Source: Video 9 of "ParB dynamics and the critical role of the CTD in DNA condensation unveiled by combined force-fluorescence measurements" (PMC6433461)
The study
The authors combine lateral magnetic tweezers, which set the force on a single DNA molecule, with TIRF fluorescence microscopy, which shows protein on it. They ask how the free C-terminal domain (CTD) of ParB affects ParB's binding to DNA and its ability to condense DNA. No cells are filmed; the proteins are purified.

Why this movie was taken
It belongs to the condensation experiments, in which the pulling force is reduced from about 1 pN, which prevents condensation, to about 0.2 pN, which permits it. Here 250 nM ParB labelled with Alexa Fluor 488 (shown in green) is present with 2.5 µM CTD, tenfold more, in magnesium-containing buffer. In the matching figure the CTD is unlabelled. A DNA of about 24 kbp without parS is anchored to the coverslip at one end and to a 1 µm magnetic bead at the other. Beads can fluoresce through extra protein-coated DNA, and DNA near the bead may be invisible because TIRF light penetrates only a short distance. Single panel; the clock appears to be min:s; 5X accelerated; no scale bar. The exact force over time in this file is not stated.

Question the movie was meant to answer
With excess CTD present, what happens over time to the ParB signal along the DNA and to the DNA's extension?

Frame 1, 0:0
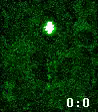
A single DNA of about 24 kbp is held between the coverslip and a magnetic bead, so its length reports the balance between the magnet's pull and any ParB bridges that draw distant segments together. In *B. subtilis*, ParB gathers DNA around parS sites to help segregate the chromosome. This DNA lacks parS, so only non-specific binding is tested. From other work, the ParB CTD both pairs ParB into dimers and carries a lysine-rich surface that binds DNA, and bridging between ParB molecules condenses DNA when force is low. Free CTD could therefore occupy DNA, or swap into ParB dimers and leave them unable to bridge. The experiment asks whether tenfold excess CTD strips ParB away, blocks condensation, or both.

At the start the tether appears extended: sparse, weak ParB puncta line up below the bead, ending far from it at what is probably the coverslip anchor. ParB on the DNA barely exceeds the background from protein in solution or on the surface, so occupancy seems low or patchy, though one frame cannot say whether CTD is the cause. The gap next to the bead need not be bare DNA, because the tether there probably rises out of the TIRF light. The bead's intense signal likely comes from extra ParB-coated DNA.

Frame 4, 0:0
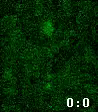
The DNA keeps its extension over this very short interval, all within the same clock second: the bead stays at essentially the same distance from the ParB spot near the probable anchor. There is no sign yet of ParB bridges shortening the tether, but with the force unknown, this cannot show whether CTD is blocking condensation.

What changes is the bead, whose signal falls steeply within the first few frames and then levels off as a faint glow. Stripping of ParB by CTD is an unlikely cause, since the already weak tether signal shows no matching collapse. More likely, dyes or intrinsic fluorescence fixed on the bead bleach as illumination begins, or the bead rises away from the surface. The early glare is therefore weaker evidence for extra ParB-coated DNA than I suggested.

Along the tether, ParB remains sparse. The puncta flicker near background, and only the one near the anchor recurs, so brief, low-occupancy binding is plausible but unproven.

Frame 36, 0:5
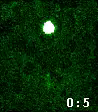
The DNA stays extended through about 5 s: the bead keeps essentially the same distance from the ParB signal near the anchor, so ParB bridges have not measurably shortened it. Because the force is unknown, this could mean that CTD blocks bridging or simply that tension is still too high.

The bead signal drops and recovers repeatedly, ending at saturation, which rules out the irreversible bleaching I favoured earlier. The bead is probably bobbing thermally through the steeply decaying TIRF light, so its brightness reports height more than ParB gain or loss.

Some ParB does remain on the DNA. Near the anchor, one or two puncta, at times joined into a short line pointing toward the bead, now recur at the same place, making real binding more likely than noise. The DNA between there and the bead stays near background even when the bead is brightest. Low occupancy in excess CTD would explain this, but DNA rising away from the surface could also hide bound ParB.

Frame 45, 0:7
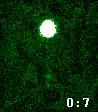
The DNA remains essentially extended through about 7 s, though it may just be starting to shorten. In the second half of this interval the bead's centre creeps toward the anchor by about 1–2% of the tether length. That is small beside its jitter, and its growing glow could bias it, so ParB bridging is not implied.

The bead's saturated signal now grows over about a second and then stays high instead of dropping and recovering, so random thermal bobbing alone is a weaker explanation than I suggested. The bead is probably settling deeper into the TIRF light. A weakening magnetic pull could explain both this and the creep, because it would lift the bead less and stretch the DNA less. ParB accumulating on extra bead-bound DNA is possible too.

On the tether, ParB persists as two weak puncta near the anchor. Over the interval as a whole, a faint trace also rises above background along the DNA between them and the bead. It appears as the bead brightens, so it is more likely DNA carrying sparse ParB coming into the light than new binding.

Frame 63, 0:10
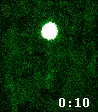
The DNA is now shortening. By the end of this interval the bead is about 5% of the tether length closer to the anchor than at the start of the movie, several times its jitter along the DNA, and the approach is gradual. A few ParB bridges could do this, but lower magnetic tension alone would also let DNA recoil entropically. The bead swings sideways more than it moves along the DNA, as expected for a tether under thermal motion.

The bead's signal stays saturated and steady in size, so it has probably settled lower in the TIRF light, and there is no sign of ParB continuing to build up on it.

The two anchor-side ParB spots change in opposite senses. The upper one, nearer the bead, is on average about half again as bright as in the first five seconds, with a faint line running from it toward the bead, while the lower one is somewhat weaker. The gain follows the bead's descent, so it is probably the bead-side DNA moving into stronger light rather than more ParB binding. Alignment with the tether favours ParB on the DNA over surface debris. Single-frame fading here is within the noise.

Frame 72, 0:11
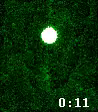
The DNA now shortens rapidly. Over about a second and a half the bead closes roughly a tenth of its distance to the upper ParB punctum, at about 4% of the tether length per second, bringing the total to about 12% since the start. The approach looks uneven, but the jumps are no larger than the bead's thermal jitter, so they need not be discrete bridging steps. ParB bridging need not be the cause at all: from standard DNA elasticity, bare DNA loses about a quarter of its extension between 1 and 0.2 pN, so entropic recoil under falling magnetic pull would suffice. The next test is whether the tether settles at a new length or keeps collapsing.

ParB also shows along more of the DNA, at times as a thin line reaching almost to the bead, and both the line and the upper punctum are brighter on average than before. Protein does remain bound despite tenfold CTD. Slackening DNA dipping nearer the surface probably makes more of it visible, so the line does not demonstrate new binding. Signal also continues past the punctum, away from the bead, so the punctum probably sits on the DNA rather than at the anchor.

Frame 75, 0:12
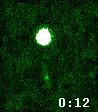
The DNA is probably still shortening. The bead barely changes its distance in the first moments and then shifts inward by about 4% of the bead-to-punctum distance. This is what its recent pace predicts over half a second, so there is no sign yet of settling at a new length, and the interval is too short to tell recoil from zipping by ParB bridges.

The tether also swings sideways, with the bead drifting to one side by nearly a tenth of the tether length, its widest excursion so far. In lateral tweezers the force is read from this sideways motion, which widens as the pull falls (PMC5831119). A wide swing therefore suits reduced tension, though one excursion does not measure it.

ParB remains on the DNA despite excess CTD. As the bead swings, the upper punctum shifts the same way by a little under half as much, and its faint tail leans with it. That supports ParB carried on a DNA that pivots about an anchor beyond the puncta.

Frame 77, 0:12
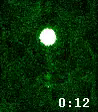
The tether swings back. The bead returns sideways most of the way in about a third of a second, so the drift was a reversible excursion rather than ParB bridges pulling the DNA to one side. A swing out and back is what a pivoting tether does under thermal motion. The bead's distance from the anchor hardly changes, but over so short a time ongoing shortening would be hidden in its jitter, so this is not yet a new length.

The upper ParB punctum follows the bead by roughly a third to a half of its displacement, again as expected for protein carried on DNA that pivots farther along. The lower punctum, present since the start but weaker recently, stands out again as a small sharp spot, while the upper one looks more diffuse. A change in a single frame like this is within the noise, so it shows neither binding nor exchange. A faint trace also lies between bead and puncta, so some ParB remains bound without visible accumulation or condensation.

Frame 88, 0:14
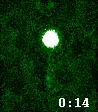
The DNA is still shortening, but more slowly. The bead moves inward by about another 4% of the tether length over nearly two seconds, at roughly a third of its earlier pace, bringing the total to about 18% since the start. Back-and-forth jitter makes parts of this look like a step around 0:13, but the trend is a smooth slowing. Recoil approaching a new balance at lower pull explains that well. A few ParB bridges could contribute, but nothing here resembles runaway condensation.

The upper ParB punctum has itself moved toward the anchor since the early seconds, and its distance from the presumed anchor has fallen by about the same fraction as the bead's. That is what a tether slackening evenly along its length would do, and it argues against a local cluster of bridges reeling in one segment.

ParB stays on the tether despite tenfold CTD, as two anchor-side puncta with a faint, broken line continuing almost to the bead. Frame-to-frame changes in the puncta are within the noise. Neither stripping nor further accumulation of ParB is evident.

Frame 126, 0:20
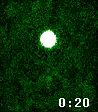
The tether's free motion ends abruptly in this interval. Until about 0:16 the bead still swings widely, at 0:15 by nearly a tenth of the tether length, and then moves briefly outward by about 4% before coming back. Within a few frames it then freezes, and its sideways motion falls about tenfold, to a fraction of a percent of the tether length. Stronger magnetic tension would have pulled the DNA out again, and it does not lengthen. The bead has therefore most likely stuck to the coverslip, which fits its earlier settling into the TIRF light.

This limits what the constant length can show. Shortening had already slowed to a near halt while the bead was still free, which suits entropic recoil to a new force balance. After 0:16 a stuck bead could hold the DNA ends apart whether or not ParB bridges form, so the hold is not evidence that CTD blocks them.

Before the freeze, the upper punctum follows the bead's swings by about a third, again as ParB carried on pivoting DNA would. ParB remains sparse: both puncta keep their average brightness through 0:20, and the faint trace toward the bead is weaker than at its best but still above background. There is no evidence of stripping by CTD.

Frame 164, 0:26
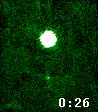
The DNA keeps its length through 0:26, but the bead is still frozen, moving sideways by only about 0.3% of the tether length. A freely pivoting tether at low force should swing far more, as this one did before 0:16. A bead stuck to the coverslip explains both the stillness and the fixed length, so the hold says little about whether ParB bridges form. What can still be judged is the DNA between the fixed ends, and it shows no bright, growing cluster.

ParB remains on the DNA. Averaged over the interval, the upper punctum is as bright as before and stays above background throughout, with the weaker lower one beyond it and a faint trace toward the bead. A dip near 0:24 lasts about a second and recovers at the same place. Most of the remaining flicker is no larger than background noise. This steadiness argues against progressive stripping by CTD and against fast bleaching, and occupancy shows no lasting gain either.

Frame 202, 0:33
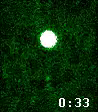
The DNA still neither condenses nor re-extends: the bead stays at the same distance from the upper ParB punctum through 0:33. The bead remains almost motionless, as it has since about 0:16, so it is probably stuck and this constancy cannot show that CTD blocks bridging. If bridges were gathering slack DNA between the fixed ends, the ParB signal should concentrate or the two puncta should draw together, and neither happens.

Sparse ParB persists despite tenfold CTD. The upper punctum weakens at 0:27–0:28, recovers by 0:30 and stays at the same place, while the weaker lower spot beyond it keeps its average brightness. These dips are only slightly larger than the noise, so exchange of ParB, small height changes of the DNA and imaging noise cannot be told apart. Repeated recovery argues against progressive stripping. Signal does not spread toward the bead.

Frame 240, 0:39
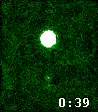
The DNA keeps its length through 0:39, and the bead stays as still as it has been since about 0:16. For a freely pivoting tether of roughly this length at 0.2 pN, standard polymer physics predicts sideways thermal motion of around 5% of the tether length, but this bead varies by only about 0.3%. Stronger tension could damp its motion only by stretching the DNA, and the DNA has not lengthened. The bead is therefore probably stuck to the coverslip, which its steadily saturated TIRF signal also suits, and a stuck bead could hide bridging.

ParB persists near the anchor despite tenfold CTD. The upper punctum is at times sharp, as at 0:38–0:39, and at times diffuse, but its average brightness and position are unchanged, and the weaker spot beyond it keeps the same spacing. The DNA between them therefore shows no sign of compaction, and ParB is neither lastingly lost nor accumulating.

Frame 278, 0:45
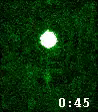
The DNA still neither condenses nor re-extends. Any approach of the bead to the upper ParB punctum is about 1% of the gap, within its jitter. The bead's sideways motion also stays below half a percent of the tether length, far less than at 0:12. That keeps a bead stuck to the coverslip the likeliest explanation, so the constant length remains weak evidence that CTD blocks ParB bridging.

ParB stays on the DNA: the upper punctum alternates between a diffuse spot and a sharp point, and at 0:45 a faint, broken line extends toward the bead with a short tail beyond the punctum. Averaged over the interval, the punctum and the weaker second spot are about as bright as before, so most of these changes are noise. Thermal undulation of the DNA itself, or sparse ParB binding and leaving, could add to them. Nothing here indicates stripping.

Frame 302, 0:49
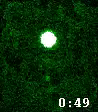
The DNA still neither condenses nor re-extends: bead and upper ParB punctum keep the same spacing through 0:49. The bead still shows almost no sideways motion, so it is probably stuck to the coverslip, and the fixed length cannot by itself show that CTD blocks bridging.

ParB remains on the DNA, sparse and flickering. The punctum is sharp at 0:47, gives way briefly to a thin line reaching almost to the bead, is hardly visible for a moment near 0:49 and returns within a fraction of a second at the same place. Such brief dips are close to the noise, so they need not mean ParB leaving and rebinding. On average both anchor-side spots are a little dimmer over these last four seconds than before. The bead's glow has also shrunk slightly since the teens, so slow bleaching could contribute, but some loss of ParB is possible. This DNA has no parS to hold ParB at one site: a lasting small cluster, or DNA lying closest to the surface there, could explain the fixed position. There is no accumulation, and no clear stripping.

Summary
A DNA tether's length is set by magnetic pull against its own elasticity, plus any ParB bridges drawing segments together. This DNA lacks parS, so ParB binds non-specifically; excess CTD could compete for DNA or form dimers unable to bridge. At 0:0 the DNA is extended, with two weak ParB puncta near the anchor. The bead first flickers, then brightens to saturation by about 0:7, probably because it settles deeper into the TIRF light. From about 0:6 to 0:14 the DNA shortens smoothly by 18–20%, fastest around 0:11, while the bead's sideways swings widen, as expected if the pull is falling. Bare DNA should lose about a quarter between 1 and 0.2 pN, so entropic recoil suffices, though a few bridges could contribute. As the bead settles, the upper punctum and the trace toward the bead brighten and the lower spot weakens; afterwards ParB is steady, with slight dimming at the end. At about 0:16 the bead freezes, probably stuck to the coverslip, so the later constant length is weak evidence about bridging.

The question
With excess CTD, the DNA shortens modestly and then stops; it does not collapse toward the anchor (compare 0:0, 0:10, 0:12, 0:16 and 0:49). ParB signal stays weak but present near the anchor through 0:49, so CTD does not visibly strip all ParB, and no condensed cluster forms. In the paper's companion movie with ParB alone (Video 7), the bead-to-anchor distance instead falls by about three quarters in about 8 s, and the ParB-coated DNA gathers brightly at the anchor. The contrast supports blocked condensation. The useful window here is short, however: about two seconds between the end of shortening and the bead freezing. The companion movie without magnetic force (Video 10) is reported not to condense with CTD, which supports the same reading. This movie alone cannot show how much ParB was lost, because it has no frame before CTD and no force readout, and brightness is not comparable between the files. In other work, excess CTD prevented condensation equally well when mutated so that it could not bind DNA, pointing to competition for the ParB dimer interface (PMC5731820). ParB remaining on uncondensed DNA fits that, but does not prove it.

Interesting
1. ParB puncta recur at the same place without parS. They could be long-lived clusters, sequence preference, or DNA lying closest to the surface there. I have low confidence in choosing. Reversing the DNA's orientation, or adding a DNA dye and photobleaching the spot, would separate these.

2. The upper ParB spot moves toward the anchor as the bead does, and its distance from the presumed anchor shrinks by about the same fraction as the bead's. The two spots end about a quarter closer. If the upper spot marks a fixed DNA site, the DNA slackened evenly along its length, as entropic recoil predicts, rather than being reeled in locally by bridges. Confidence is moderate, because the anchor is inferred from where the signal ends and the lower spot barely moves. Fixed fluorescent marks on bare and ParB-coated DNA would test it.

3. The bead's sideways motion drops about tenfold within a few frames at about 0:16. I am sure of the stillness and fairly confident of sticking, because stronger tension would have lengthened the DNA. Beads also go still in companion movies without CTD (Videos 2 and 11), so this need not involve CTD. Raising the force should re-extend a free tether; a stuck bead would stay put.

